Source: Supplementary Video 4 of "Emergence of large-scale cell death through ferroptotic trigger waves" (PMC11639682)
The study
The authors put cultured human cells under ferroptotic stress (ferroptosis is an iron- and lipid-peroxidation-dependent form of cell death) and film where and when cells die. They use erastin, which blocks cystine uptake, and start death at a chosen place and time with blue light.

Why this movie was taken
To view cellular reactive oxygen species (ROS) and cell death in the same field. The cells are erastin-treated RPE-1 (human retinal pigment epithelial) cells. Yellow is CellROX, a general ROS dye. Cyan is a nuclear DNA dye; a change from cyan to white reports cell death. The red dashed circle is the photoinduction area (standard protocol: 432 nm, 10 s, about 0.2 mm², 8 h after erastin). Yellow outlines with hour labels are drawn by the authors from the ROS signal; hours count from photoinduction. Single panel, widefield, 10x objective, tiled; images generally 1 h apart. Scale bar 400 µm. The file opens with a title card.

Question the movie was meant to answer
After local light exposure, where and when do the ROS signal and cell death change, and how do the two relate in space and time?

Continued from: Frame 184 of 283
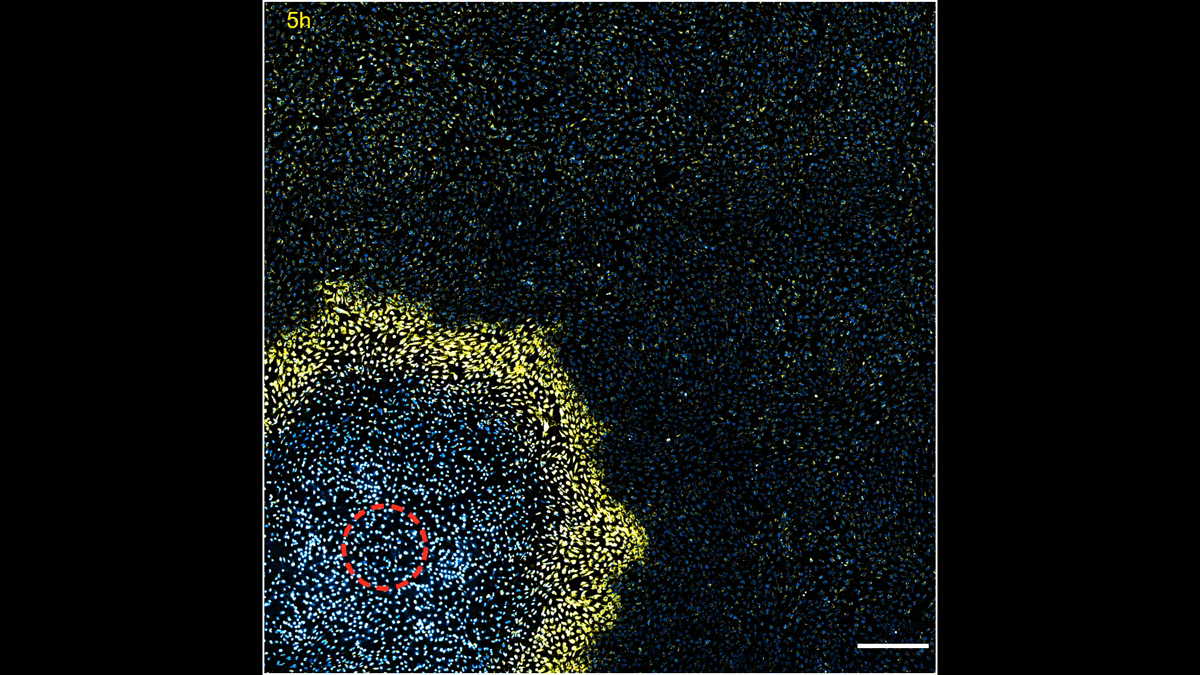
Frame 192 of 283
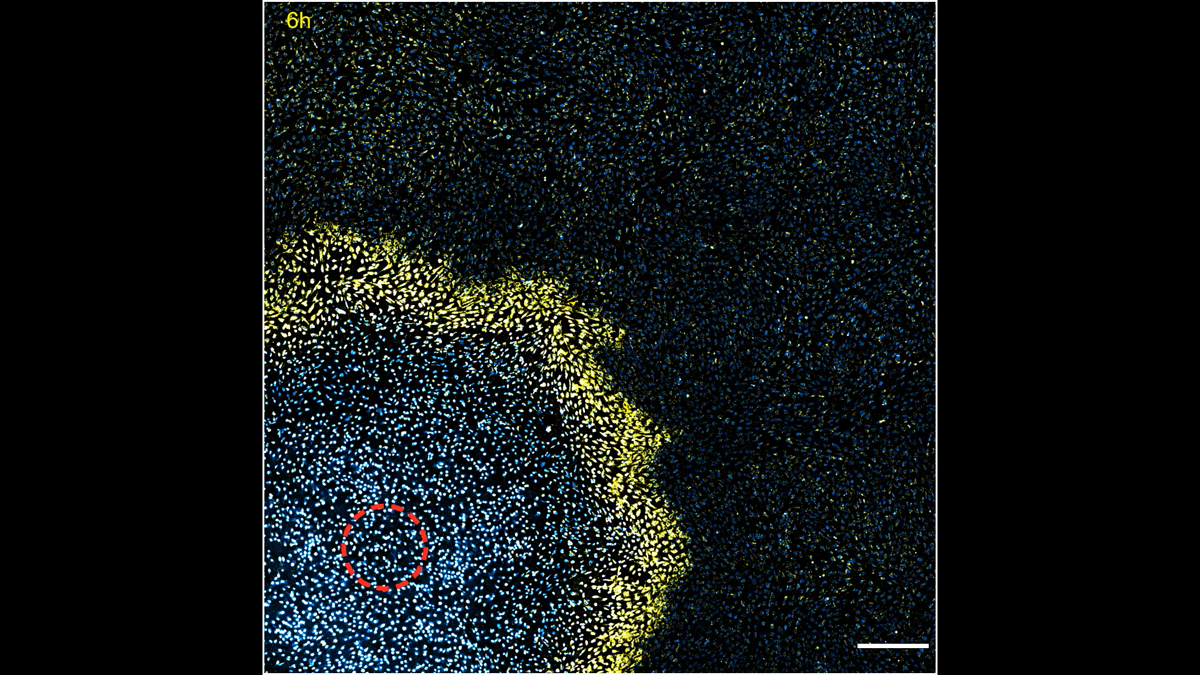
Oxidation keeps relaying through unlit RPE-1 cells: the CellROX front advances another 220-340 µm or so (about 4-5.5 µm/min), and its farthest lobe is now about 1.8 mm from the centre of the photoinduction area. Five hourly steps after 1 h show no systematic slowing or dimming, strengthening the case for self-amplifying relay. The lobe that led at 5 h gained only about 230 µm, while lagging cells beside it gained more and nearly caught up; a new notch opened elsewhere. Leads are therefore temporary, probably because local susceptibility varies while oxidized neighbours recruit laggards from several sides.

Death follows in the order suggested at 5 h. Cells on the inner side of that band have lost CellROX and now include small, dim, bluish nuclei, while many formerly bluish nuclei deeper in have whitened. This fits gradual DNA-dye entry after membrane failure. No separate oxidized foci or mass death appear ahead.

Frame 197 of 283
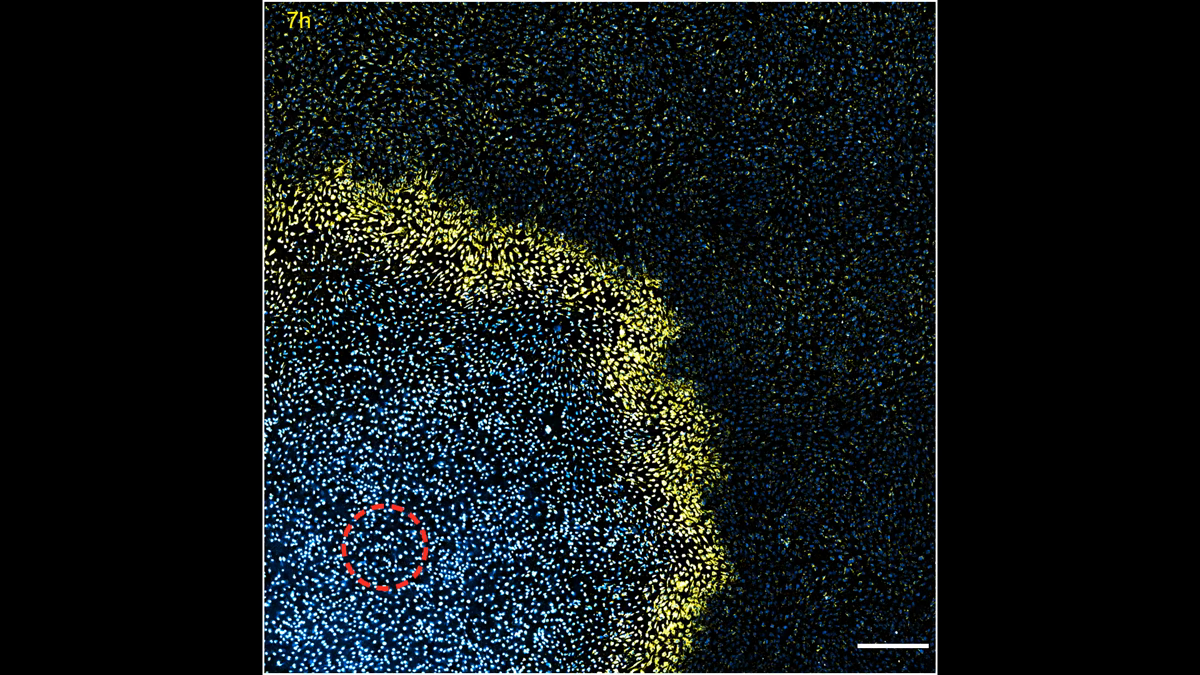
The RPE-1 sheet keeps relaying oxidation outward: the CellROX front recruits another 220-380 µm or so of unlit cells (about 4-6 µm/min), and its leading edge is now roughly 2.1-2.2 mm from the centre of the photoinduction area. The newest recruits are as bright as earlier ones and the band is still about 400 µm wide, so amplification within each cell appears to keep pace with the loss of CellROX behind it.

One recess in the front gained the most and is now nearly filled, whereas the deeper notch that opened at 6 h moved outward with its neighbours and persists. Flanking oxidized cells therefore do not always rescue a lagging patch quickly; lower susceptibility or weaker coupling may hold that patch back.

Death still follows: inner cells of the 6 h band have become compact white or bluish nuclei with little CellROX, and many dim bluish nuclei deeper in have brightened, again consistent with gradual DNA-dye entry. The sheet ahead shows no mass death.

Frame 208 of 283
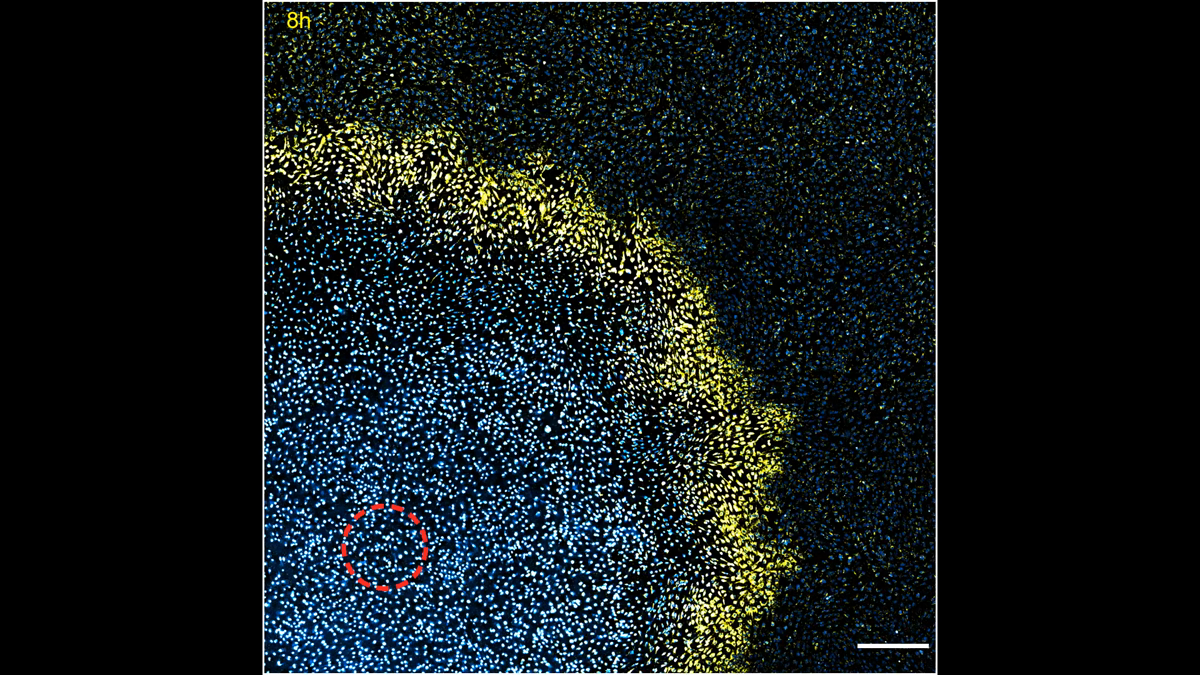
The RPE-1 sheet sustains its oxidation relay to about 2.3-2.4 mm from the centre of the photoinduction area. The CellROX front recruits another 230-380 µm of unlit cells (about 4-6 µm/min), keeping its average since 1 h near 5 µm/min. Newly oxidized cells remain bright and the band stays about 400 µm wide, as expected if each cell regenerates the signal from its own stressed chemistry.

The deep notch that persisted at 7 h is now nearly filled: it gained about 370 µm, against roughly 235 µm for the lobe beside it. Its lag was therefore temporary, so those cells were delayed rather than resistant; recruitment from both flanks probably helped. New lobes and a recess have formed elsewhere, keeping the front uneven.

Death follows again. Inner cells of the 7 h band have lost CellROX, leaving compact whitish or dim bluish nuclei, and nuclei deeper in have brightened. Ahead, there are no separate oxidized foci or mass death.

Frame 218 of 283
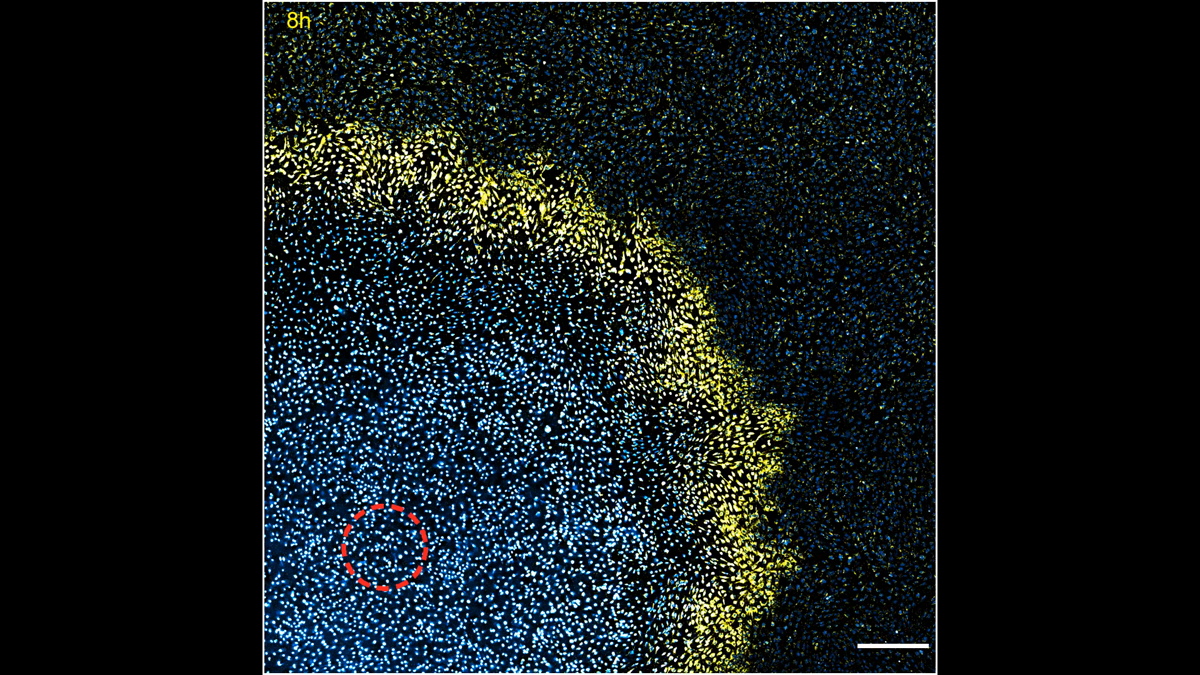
The RPE-1 sheet has not advanced: the clock still reads 8 h, and the CellROX band, the dead core and the unlit cells ahead are all the same. This is one time point held on screen, so it shows no pause and adds no speed measurement.

The held view does show how evenly the relay has spread. The front lies about 2.1-2.4 mm from the centre of the photoinduction area in every direction that can be followed, so the local leads and lags have largely averaged out. Cells beyond the upper front carry about 70% more weak, patchy CellROX than those beyond the right-hand front, yet the wave has travelled only slightly farther upward, about 2.3-2.4 against 2.2 mm. That baseline signal, which may partly be uneven dye or illumination, therefore has at most a small relation to recruitment; iron, oxidizable lipid and remaining glutathione, none of them visible here, probably matter more. The dead core stays dark in CellROX, with its nuclei still in place.

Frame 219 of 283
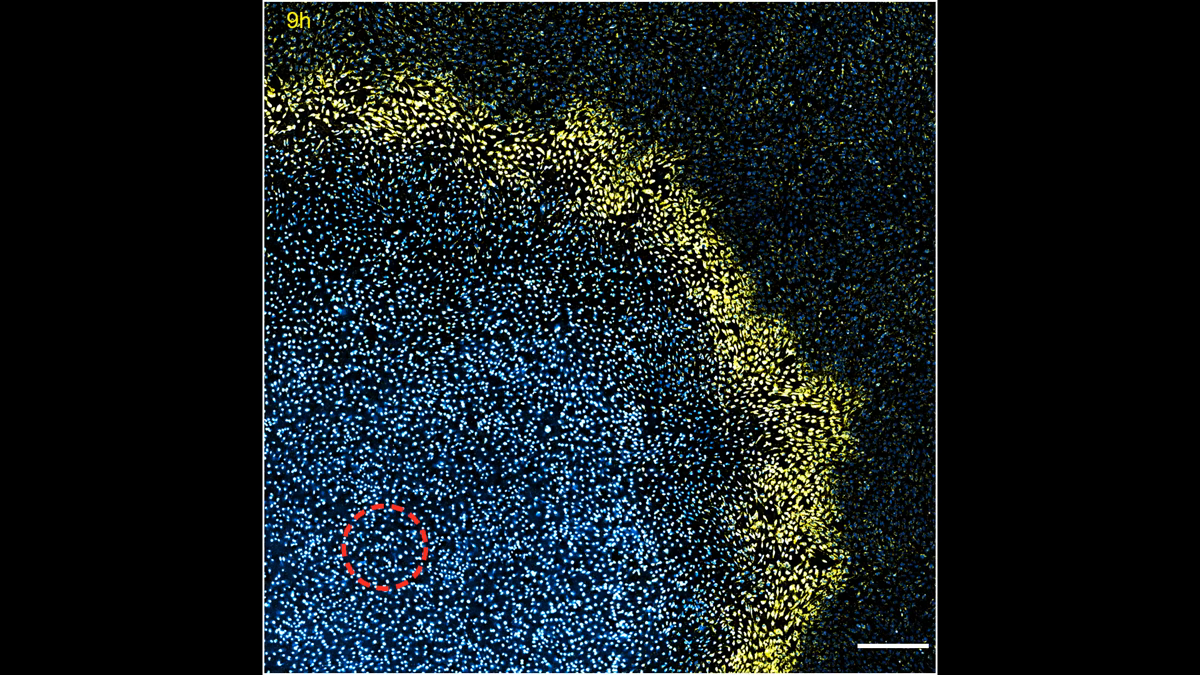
The RPE-1 sheet keeps relaying oxidation: the CellROX front recruits mostly another 270-380 µm of unlit cells (about 4.5-6 µm/min), taking its leading edge to roughly 2.6-2.8 mm from the centre of the photoinduction area. Eight hourly steps after 1 h show no sustained slowing, and newly oxidized cells are as bright as earlier ones, as expected if they renew the signal from their own lipids, iron and depleted antioxidants.

Progress is again uneven. A small lobe on the upper front at 8 h gained only about 180 µm and now sits in a recess between faster neighbours, while the leading lobe on the opposite flank stayed ahead. A local lead therefore does not predict the next hour's speed, which fits patchy susceptibility or coupling better than lasting fast tracks.

Death still trails: many inner cells of the 8 h band have lost CellROX and become compact white or dim bluish nuclei, and deeper bluish ones have brightened. The sheet ahead shows no mass death.

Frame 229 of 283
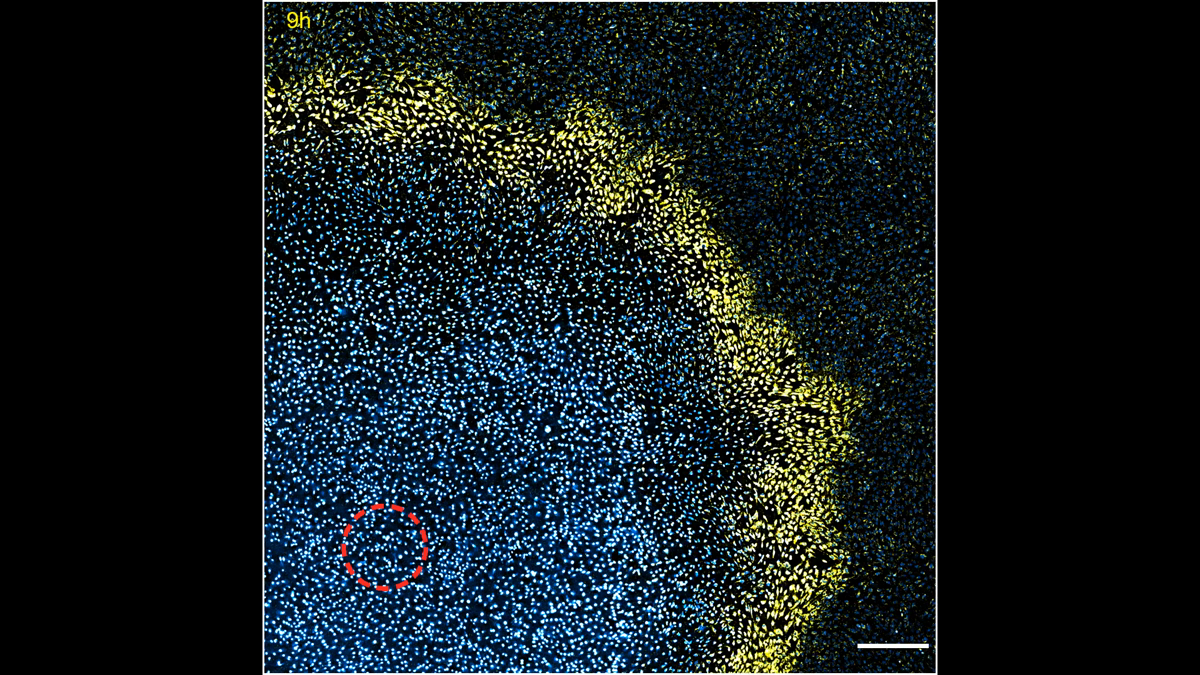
The RPE-1 sheet has not advanced: the clock still reads 9 h, and the CellROX band, the dead core and the unlit cells ahead are all the same. This is one time point held on screen, so it shows no pause and adds no speed measurement.

The held view does show that the oxidized phase is not equally long everywhere. The band is only about 200-250 µm wide along the diagonal stretch but roughly 500 µm at the right-hand lobe, so my "about 400 µm" was only an average. Band width reflects front speed multiplied by how long cells hold CellROX; where the band is thin, recruitment was probably slower or cells ruptured sooner, and hourly images cannot separate these.

The oldest dead core also has a diffuse DNA-dye haze between nuclei, which could be DNA released from ruptured cells or out-of-focus light from lifted ones.

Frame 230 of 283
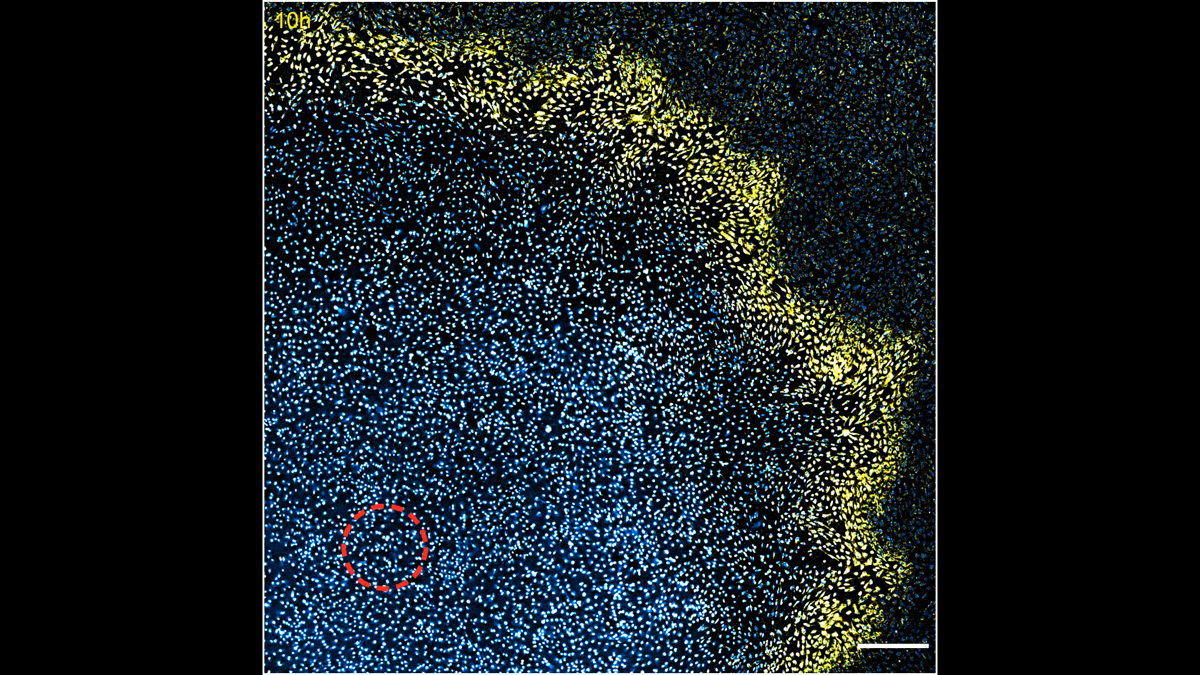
The RPE-1 sheet keeps relaying oxidation, now to about 2.7-3.2 mm from the centre of the photoinduction area. This step is very uneven: CellROX recruits roughly 350-450 µm of unlit cells at the fastest lobes, but only about 200 µm in a new recess between two of them. Averaged over all directions, the front's outward gain is about 350 µm, the largest hourly gain so far; it averaged about 290 µm an hour from 2 to 6 h and has crept up since. The relay may therefore be speeding up slightly, the opposite of what diffusion would do. Longer erastin exposure or a flatter front could explain it, although the growing lobes and inexact hourly intervals may exaggerate it.

The thin diagonal stretch seen at 9 h produced both a fast lobe and the recess. Band width therefore does not dictate the next advance, as expected if recruitment depends mainly on leading cells and the susceptibility of neighbours, rather than on how long cells behind stay oxidized.

Death still trails: many inner cells of the 9 h band are now compact white or dim bluish nuclei without CellROX. The diffuse DNA-dye haze has also spread outward behind them, consistent with late DNA release or cells lifting out of focus. No mass death appears ahead.

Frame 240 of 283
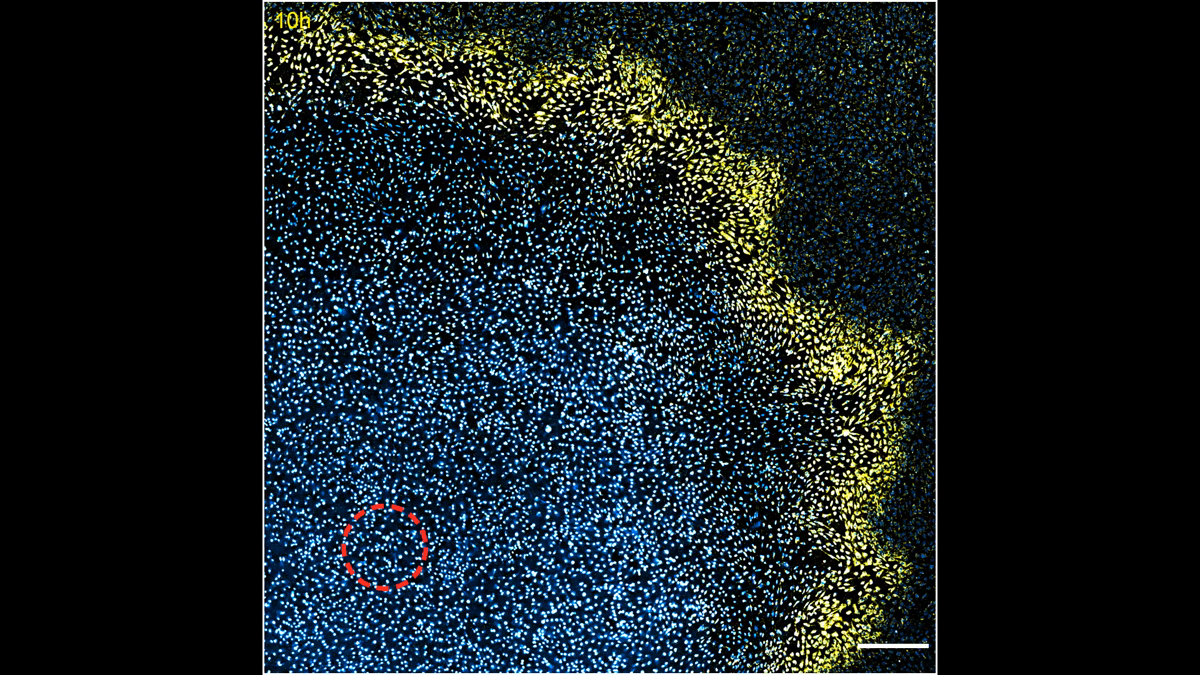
The RPE-1 sheet has not advanced: the clock still reads 10 h, and the CellROX band, the dead core and the unlit cells ahead are all the same. This is one time point held on screen, so it shows no pause and adds no speed measurement.

The held view does give two comparisons. Cells ahead of the front have had about 18 h of erastin under the standard protocol, yet they keep dim nuclei without mass death. Cystine starvation alone has therefore not killed them by now; it probably leaves them primed, and the arriving wave supplies the push.

Behind the front, nuclei in the photoinduction area look like those of unlit cells well outside it, compact and DNA-dye bright, and no sizeable island of intact cells remains. Relayed oxidation thus appears as lethal as direct light, although scattered survivors would be hard to spot at this magnification.

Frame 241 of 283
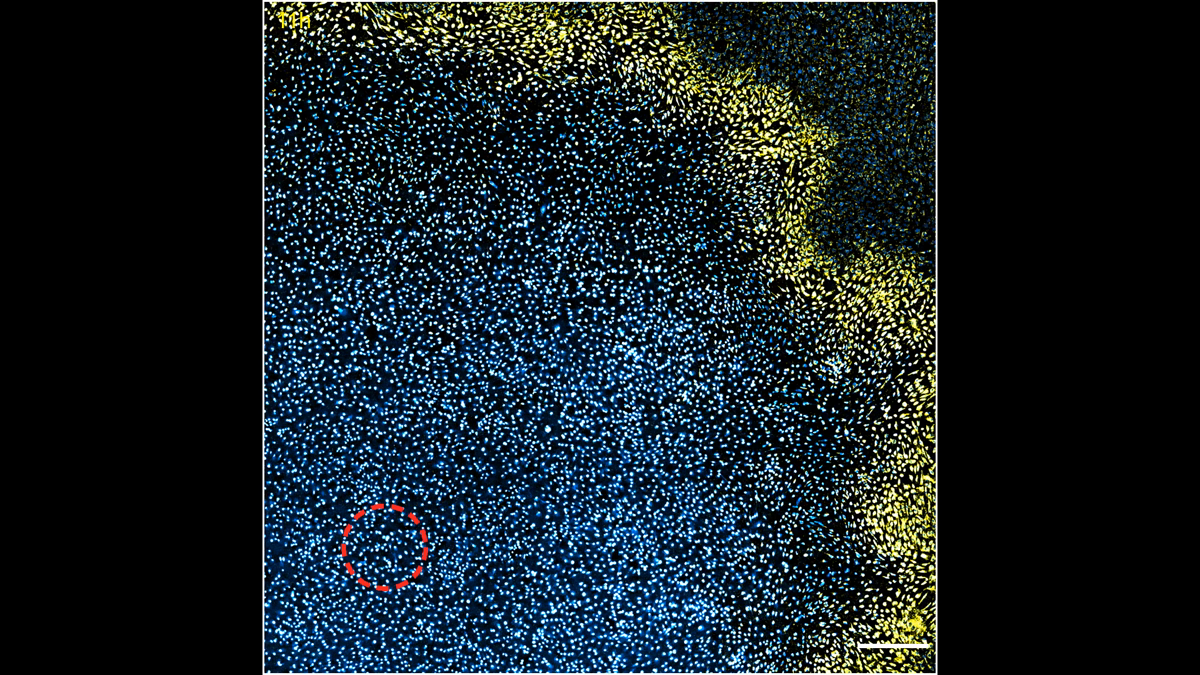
The RPE-1 sheet keeps relaying oxidation, with the leading CellROX cells now about 3.5 mm from the centre of the photoinduction area. The fastest lobe recruits roughly 340-370 µm of unlit cells (about 6 µm/min) and is still bright, while the recess beside it gains only about 150-290 µm and persists. The overall average since 1 h stays close to 5 µm/min, as expected if each cell amplifies its own oxidation.

The recess helps explain the thin band noted at 9 h. Here the outer edge moved slowly while cells on the inner side still lost CellROX and became compact white or dim bluish nuclei, so the band stayed narrow. Death therefore seems to run on each cell's own clock after oxidation begins, whatever the local front speed, and slow recruitment is the simpler cause of thinness.

The front has left the field along much of two sides. Only a corner of unrecruited cells remains, still without mass death.

